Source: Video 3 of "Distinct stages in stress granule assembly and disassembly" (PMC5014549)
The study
Stress granules are assemblies of mRNA and protein, without a membrane, that form when translation initiation is limited. The authors study how they form, change and behave after stress in human cells and yeast, using live imaging, super-resolution microscopy, photobleaching and cell lysates.

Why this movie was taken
It is the live-imaging part of the recovery experiments. Human osteosarcoma U-2 OS cells expressing GFP-G3BP1 (green; G3BP1 is a stress granule protein, so bright green foci in the cytoplasm mark stress granules) were stressed with 0.5 mM sodium arsenite for 60 min, then washed and returned to normal medium. Filming starts 56 min into recovery. Single panel, one green channel, spinning disk confocal, 100X objective. The printed clock runs from 56 to 90 min, taken as minutes of recovery. The caption gives 20 s between images, but 139 frames over the printed clock works out at about 15 s, so the exact interval is uncertain. Scale bar 5 µm.

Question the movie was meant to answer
What happens to the number, size, shape and brightness of the GFP-G3BP1 granules over time after the stress is removed?

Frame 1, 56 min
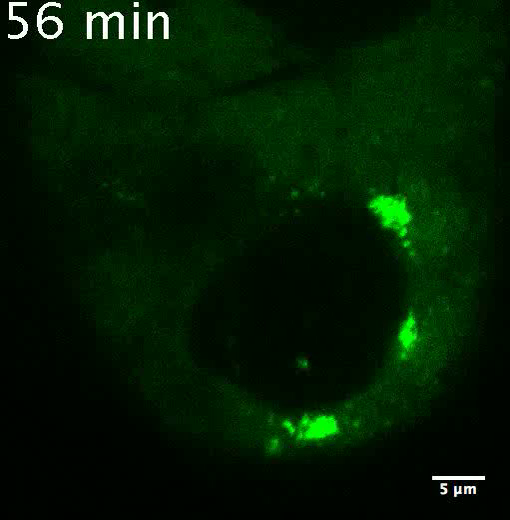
This U-2 OS cell is still carrying stress granules almost an hour after arsenite was washed out. Arsenite is known to activate the kinase HRI, which phosphorylates eIF2α and blocks initiation. Ribosomes run off, and the exposed mRNAs gather with G3BP1 and other RNA-binding proteins through many weak RNA and protein contacts. Once eIF2α is dephosphorylated, mRNAs can return to polysomes, which should remove the scaffold holding granules together. The movie tests how that happens: whether granules shrink steadily, break into pieces or dissolve abruptly.

At 56 min, most of the visible condensed GFP-G3BP1 sits in three large assemblies beside the nucleus, which excludes the protein and appears dark. They are roughly 4 µm long, with lobed, ragged outlines rather than the smooth spheres expected of a simple liquid drop. Smaller granules may have fused incompletely, or the 56 unfilmed minutes of recovery may already have roughened them; in this study's movie of arsenite onset, granules at 19 min are mostly rounded. Small foci trail from the upper assembly and flank the lower one; one frame cannot say whether these are fragments leaving or granules that never joined. Dim G3BP1 fills the cytoplasm, so a soluble pool coexists with the granules. The faint spot over the nucleus is probably a granule above or below it, or G3BP1 in a nuclear fold.

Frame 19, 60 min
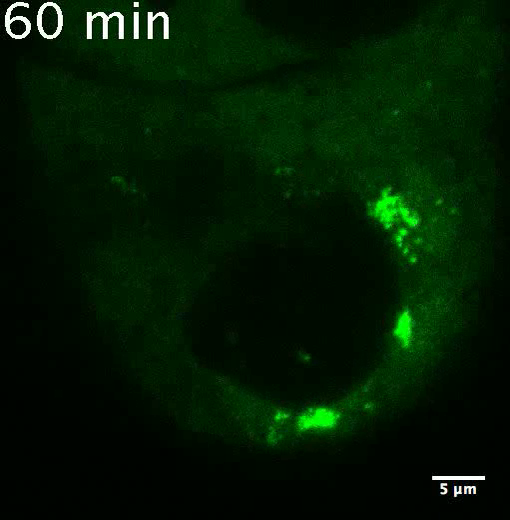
The upper stress granule assembly is coming apart into pieces rather than shrinking evenly. At 56 min it was a nearly continuous mass with a short tail. Over four minutes, gaps open through it and the tail becomes a spread of separate foci along the nuclear edge, many still bright. It keeps nearly all its condensed G3BP1 while it spreads, which makes fragmentation the likelier source of its trailing foci, although some could have moved into the focal plane. Probably, as mRNAs return to translation, the weak contacts between subunits fail before the denser regions within them dissolve, so the assembly splits where it was loosely joined.

The lower assembly takes a different course. It stays one body, yet its bright area shrinks from about 7.7 to 6.5 µm² and its condensed G3BP1 falls by roughly a sixth, while its neighbouring foci rearrange. It is therefore losing material, or tilting partly out of focus, without visibly splitting. The middle assembly changes outline but keeps its signal. Since all three share one cytoplasm, a cell-wide signal such as falling eIF2α phosphorylation cannot alone explain the difference; local packing, RNA content or pulling by the cytoskeleton may contribute.

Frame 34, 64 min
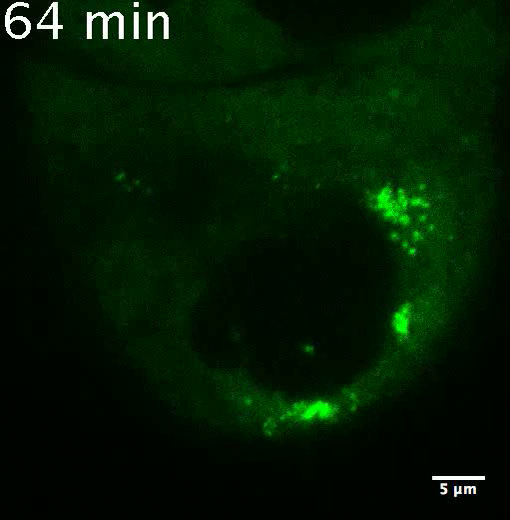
The lower stress granule assembly has now begun to loosen as well as shrink, so the assemblies differ in timing and in how they lose material. At 60 min it was one dense body; by 64 min its bright core is smaller, about a third of its 56-min condensed G3BP1 has gone, and dimmer, granular G3BP1 extends from one end along the nuclear edge toward the neighbouring foci. The upper assembly has split further, and its pieces have spread outward into the cytoplasm as separate foci of roughly half a micrometre, together keeping about four fifths of the original condensed signal. The middle one is still a single body, slightly smaller and more ragged.

The upper assembly's foci stay compact and bright after separating, which fits denser substructures held together by a weaker, more easily lost material. That remains an inference, since the foci are near the resolution limit and some may be shifting through the focal plane. Their short, irregular movements could reflect diffusion or cytoskeletal pulling. Dispersal and loss are thus running side by side. Soluble G3BP1 does not clearly rise, but that says little: the granules held only about an eighth of the G3BP1 signal in this plane at 56 min, so even complete release would raise the soluble pool only slightly.

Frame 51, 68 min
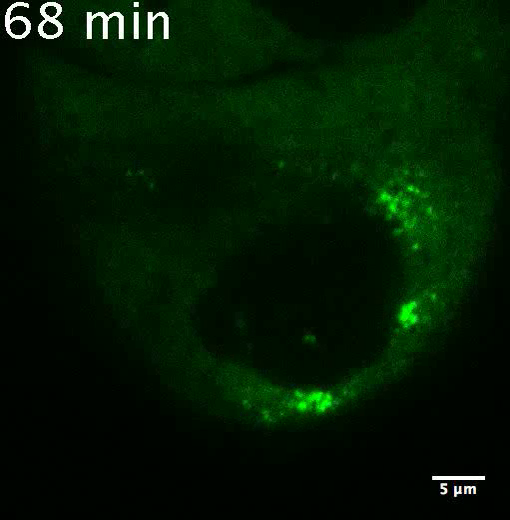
All three stress granule assemblies are now breaking up, and the upper one's pieces are dissolving. Its remaining clump loosens into smaller, dimmer foci, and it loses almost half of its remaining condensed G3BP1 between 64 and 68 min, most of it after 66 min. The middle assembly, the last compact one, grows knobs on its cytoplasm-facing side from about 66 min, and by 68 min small foci lie just beyond it, probably detached pieces. The lower assembly's core persists until about 67 min, then opens into several bright lumps with dimmer gaps between them. These lumps support the idea of dense substructures held together by a weaker material that is lost first.

Foci flanking the lower assembly have largely faded too. Bleaching alone would not spare the middle body, which still holds over four fifths of its 56-min signal. Small pieces probably lose mRNA and G3BP1 faster because more of their material is exposed at the surface.

The cell itself is also moving: its free edge beside the lower assembly has drawn in by about 3 µm since 56 min, carrying the nucleus and granules toward the neighbouring cell. This may be contraction or migration as the cell recovers, and it could tilt some foci out of the plane.

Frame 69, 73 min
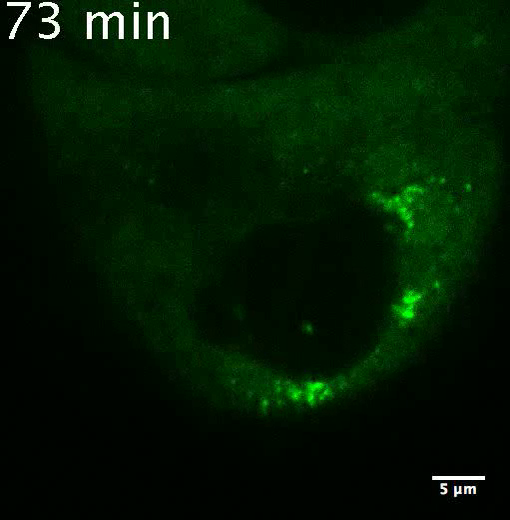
The middle stress granule assembly, the last to hold out, is now opening internally. It stretches along the nuclear edge by about 70 min, then necks into bright lobes with dim gaps by 72–73 min, with little net loss of condensed G3BP1 since 68 min. It is therefore being rearranged before it is dissolved. The lower assembly continues to open, its lumps spreading into a looser row, but it loses about a third of its remaining condensed signal. Both keep bright lumps while the material between them thins, again fitting dense substructures in a more labile matrix.

The upper assembly shows that fragmentation need not lead straight to dissolution: many of its scattered foci have gone from view, yet a branched chain of small foci remains beside the nucleus. These may be persistent cores still linked to each other or caught on ER or cytoskeleton; chance regrouping is also possible. Dim G3BP1 around the chain looks slightly hazier, perhaps local release or pieces too small to resolve.

The isolated foci on the far side of the nucleus have nearly faded. The spot over the nucleus persists and travels with it, about 3.4 µm since 56 min, as does a fainter spot near the nucleus's far side. If these are granules, small size alone does not set lifetime, but cytoplasm held in nuclear folds would also persist and move this way.

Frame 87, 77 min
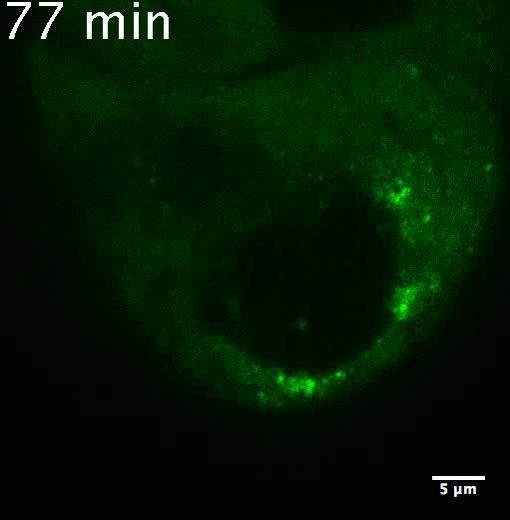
The cell is now losing condensed G3BP1 from the remaining clusters as well as scattering it. The upper chain thins and shortens until a small knot about 2 µm across remains at 77 min, its foci partly encircling a dark gap. They may surround a vesicle that excludes G3BP1, but a single view cannot exclude chance arrangement. A separate focus beside the nucleus below it stays bright through about 76 min, then dims and lies farther out, so individual pieces can last for minutes.

The middle assembly keeps its lobes until about 76 min, then dim, grainy G3BP1 spreads from its cytoplasmic side while a bright strip remains against the nucleus. Its condensed signal now drops for the first time since it began to open. Probably its exposed side is shedding pieces too small to resolve. The lower assembly mostly reshuffles and dims slightly, with one focus separated along the nuclear edge from about 74 min.

The spot over the nucleus dims by about a third at 76–77 min; so short a dip could be a shift in focus as easily as dissolution. Soluble G3BP1 shows no cell-wide rise, although cytoplasm between the upper and middle clusters is now somewhat brighter than at 56 min.

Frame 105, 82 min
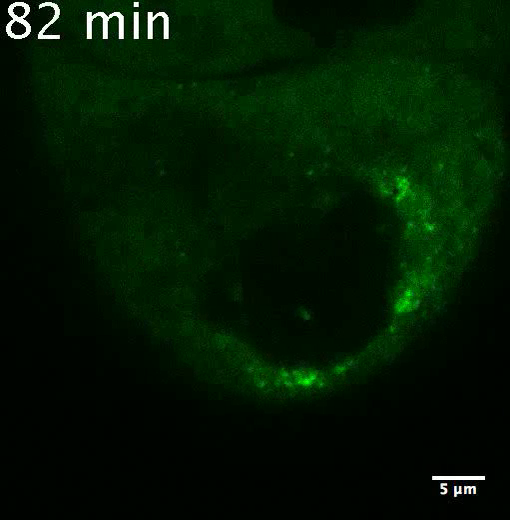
The remaining stress granule assemblies are turning into loose fields of small foci and haze, as their dense parts dim and separate. The middle assembly changes most: its bright strip against the nucleus frays from about 79 min into a grainy patch reaching into the cytoplasm, leaving one smaller lump at 82 min. The upper knot opens into scattered foci by 79–80 min, and by 82 min dim foci and haze nearly bridge the two groups. The lower assembly flattens into a dimmer row, and its side focus fades.

The haze stays local: cytoplasm between the upper and middle groups is about a third brighter than at 56 min, while cytoplasm away from them has not brightened. This suggests G3BP1 is still held in clusters too small to resolve, since freely soluble protein should spread through the cell within seconds to minutes. Thicker cytoplasm there could contribute, because the cell's free edge has by now drawn in by more than 5 µm.

The upper foci again border a dark gap at 82 min, fitting a vesicle among them, though the gap was unclear in between. The spot over the nucleus brightens again by about 80 min and dips once more at 81–82 min. Such swings are better explained by focus than by dissolution, and the nucleus's outline in this plane is now about 30% smaller than at 56 min, as expected if the cell is also shifting in depth or changing shape.

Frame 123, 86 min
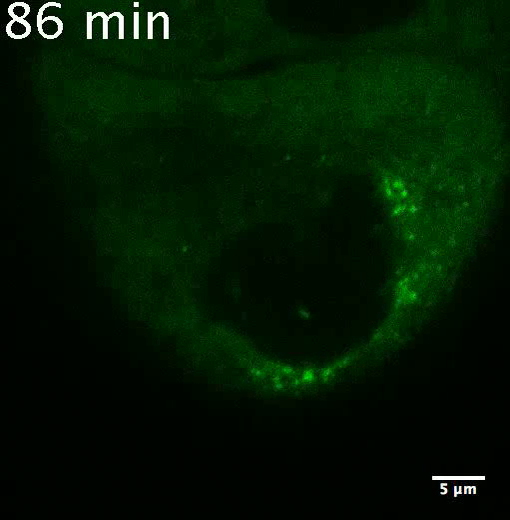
The stress granule remnants are now mostly small, separate foci, and the middle assembly has lost its last solid lump. That lump dims and loosens from about 83 min, leaving a few joined foci against the nucleus by 85–86 min, with roughly half of the condensed G3BP1 it still had at 82 min gone. The assembly that kept its material longest thus ends with a rapid loss once it has opened up. The lower assembly resolves into a row of discrete foci, several still bright, as the material between them thins. This again fits cores that outlast what joins them, and shows that separating does not immediately dissolve them. G3BP is known to exchange with the cytosol within about a minute (PMC3132543), so a lasting focus means lasting binding sites, not trapped G3BP1.

The upper foci form an arch by about 84 min, then a nearly closed ring around a dark gap at 85–86 min. They could sit around a vesicle or other G3BP1-excluding structure, but the gap opens and closes between views, so focus drift or chance arrangement explains it as well.

Between the upper and middle groups, foci come and go within haze that stays brighter than the cytoplasm across the nucleus. Some of that haze may therefore be thicker cytoplasm rather than tiny clusters. The spot over the nucleus persists.

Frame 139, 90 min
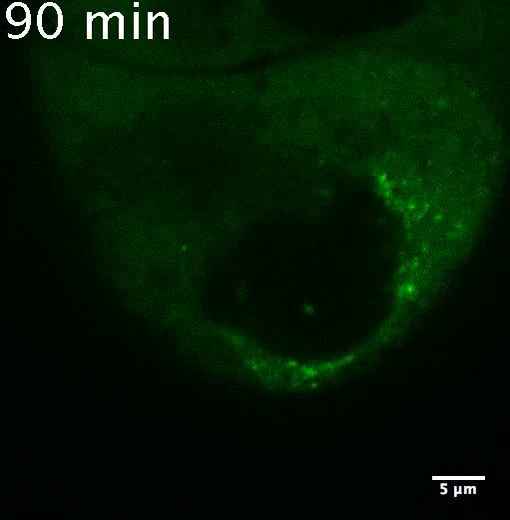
The cell reaches 90 min of recovery with its large stress granules largely dismantled but not cleared. The upper ring is gone by 87–88 min; its foci draw into a knot by 88–89 min, then string out along the nuclear edge by 90 min, with several lying farther into the cytoplasm. A lasting vesicle among them therefore looks less likely than shifting foci. The middle cluster briefly tightens around 87 min, then opens again, leaving one bright focus and smaller ones toward the upper group. Such regrouping suggests the pieces stay loosely linked or confined beside the nucleus, though focus shifts contribute. The lower row grows dimmer and less distinct, probably as its cores lose G3BP1.

Across the movie, three large assemblies become many smaller, mostly dimmer foci, and at least two thirds of the condensed signal in this plane is lost. Earlier work summarised in a review described stress granules dissolving rather than breaking into smaller foci (PMC3132543); this cell shows breaking up, followed or accompanied by uneven dissolution. That fits stable cores in a more labile shell, but shape alone cannot prove it. Foci and haze still present at 90 min leave complete disassembly unseen. The absence of a cell-wide soluble rise does not argue against release, because the granules held too small a share of the cell's G3BP1 for it to show.

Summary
Arsenite is known to block translation initiation through eIF2α phosphorylation. Released mRNAs then gather with G3BP1 and other proteins into stress granules, and recovering translation should withdraw those mRNAs. In this U-2 OS cell, three ragged assemblies, roughly 4 µm long, still sit beside the nucleus at 56 min of recovery. They come apart by different courses. The upper one splits first, by 60 min, keeping most of its condensed G3BP1 as compact foci spread; these then lose almost half of it between 64 and 68 min. The lower one shrinks from the start while still a single body, loosens by 64 min and opens into lumps by 68 min. The middle one sheds small foci around 68 min and divides into lobes by 73 min with little loss, then fades and loses its last solid lump by 85–86 min. Many pieces dim or vanish, while others persist or regroup. By 90 min, strings of small, mostly dim foci and local haze remain. This fits dense substructures joined by weaker material that fails first, with loss of G3BP1 running alongside or after. Meanwhile the cell's free edge draws in by about 6 µm and carries the nucleus with it. mRNA and translation were not imaged, so their roles are inferred.

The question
The movie answers partly. Size and shape are clearest: compact assemblies at 56 min become clusters of separate foci at 64 and 73 min, then loose rows and haze at 82 and 90 min. The number of resolved foci rises first, from roughly 23 at 56 min to about 36 near 64–65 min, then falls to about 25; focus drift and unresolved clusters make the final count unreliable. Brightness falls throughout: condensed signal in this plane drops by about a sixth by 64 min and by at least two thirds by 90 min. The early granules are saturated on display, so initial loss is underestimated. Bleaching cannot explain most of it, since the middle assembly keeps over four fifths of its signal to 73 min. Clearance is incomplete at 90 min. Soluble G3BP1 shows no cell-wide rise, but granules held only about an eighth of the visible signal at 56 min, so their release would hardly show. This is one cell in one optical plane, without its first 56 min of recovery, and the nucleus's outline shrinks by about 30%, so shape or focus changes contribute.

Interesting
1. Assemblies in one cytoplasm differ in timing and in whether they split before losing G3BP1 (upper, middle) or shrink first (lower). Earlier work described dissolution rather than fragmentation (PMC3132543); both seem to occur here. Local RNA content, packing or cytoskeletal pulling may decide. The difference is clear, its cause unknown, and tilting of the lower edge could add to its loss. Volumetric imaging with mRNA labels and microtubule or actin inhibitors could test this.

2. A small spot overlying the nucleus moves with it and survives to 90 min, dimmer but still clear, and a fainter spot does the same, while isolated foci on the nucleus's far side largely fade by 73 min. In this study's movie of arsenite onset, one nucleus contains a slit filled with G3BP1 before stress, and granules later form inside it. A granule, or just cytoplasm, in a nuclear fold is therefore plausible here. Persistence is fairly certain, identity is not. Z-stacks with a nuclear envelope marker and a second granule protein would help.

3. Fragments and haze stay mostly near their parent assemblies, sometimes regrouping, and the cytoplasm between the upper and middle groups brightens by about a third by 82 min while cytoplasm elsewhere does not. The pieces may be tethered to ER or cytoskeleton, or remain as clusters too small to resolve; in other cells, stress granules move along microtubules and need them to disassemble (PMC3132543). Confidence is moderate, because thicker cytoplasm in the retracting cell and focus shifts contribute. Single-particle tracking with ER and microtubule markers, plus fluorescence correlation spectroscopy in the haze, could separate these.

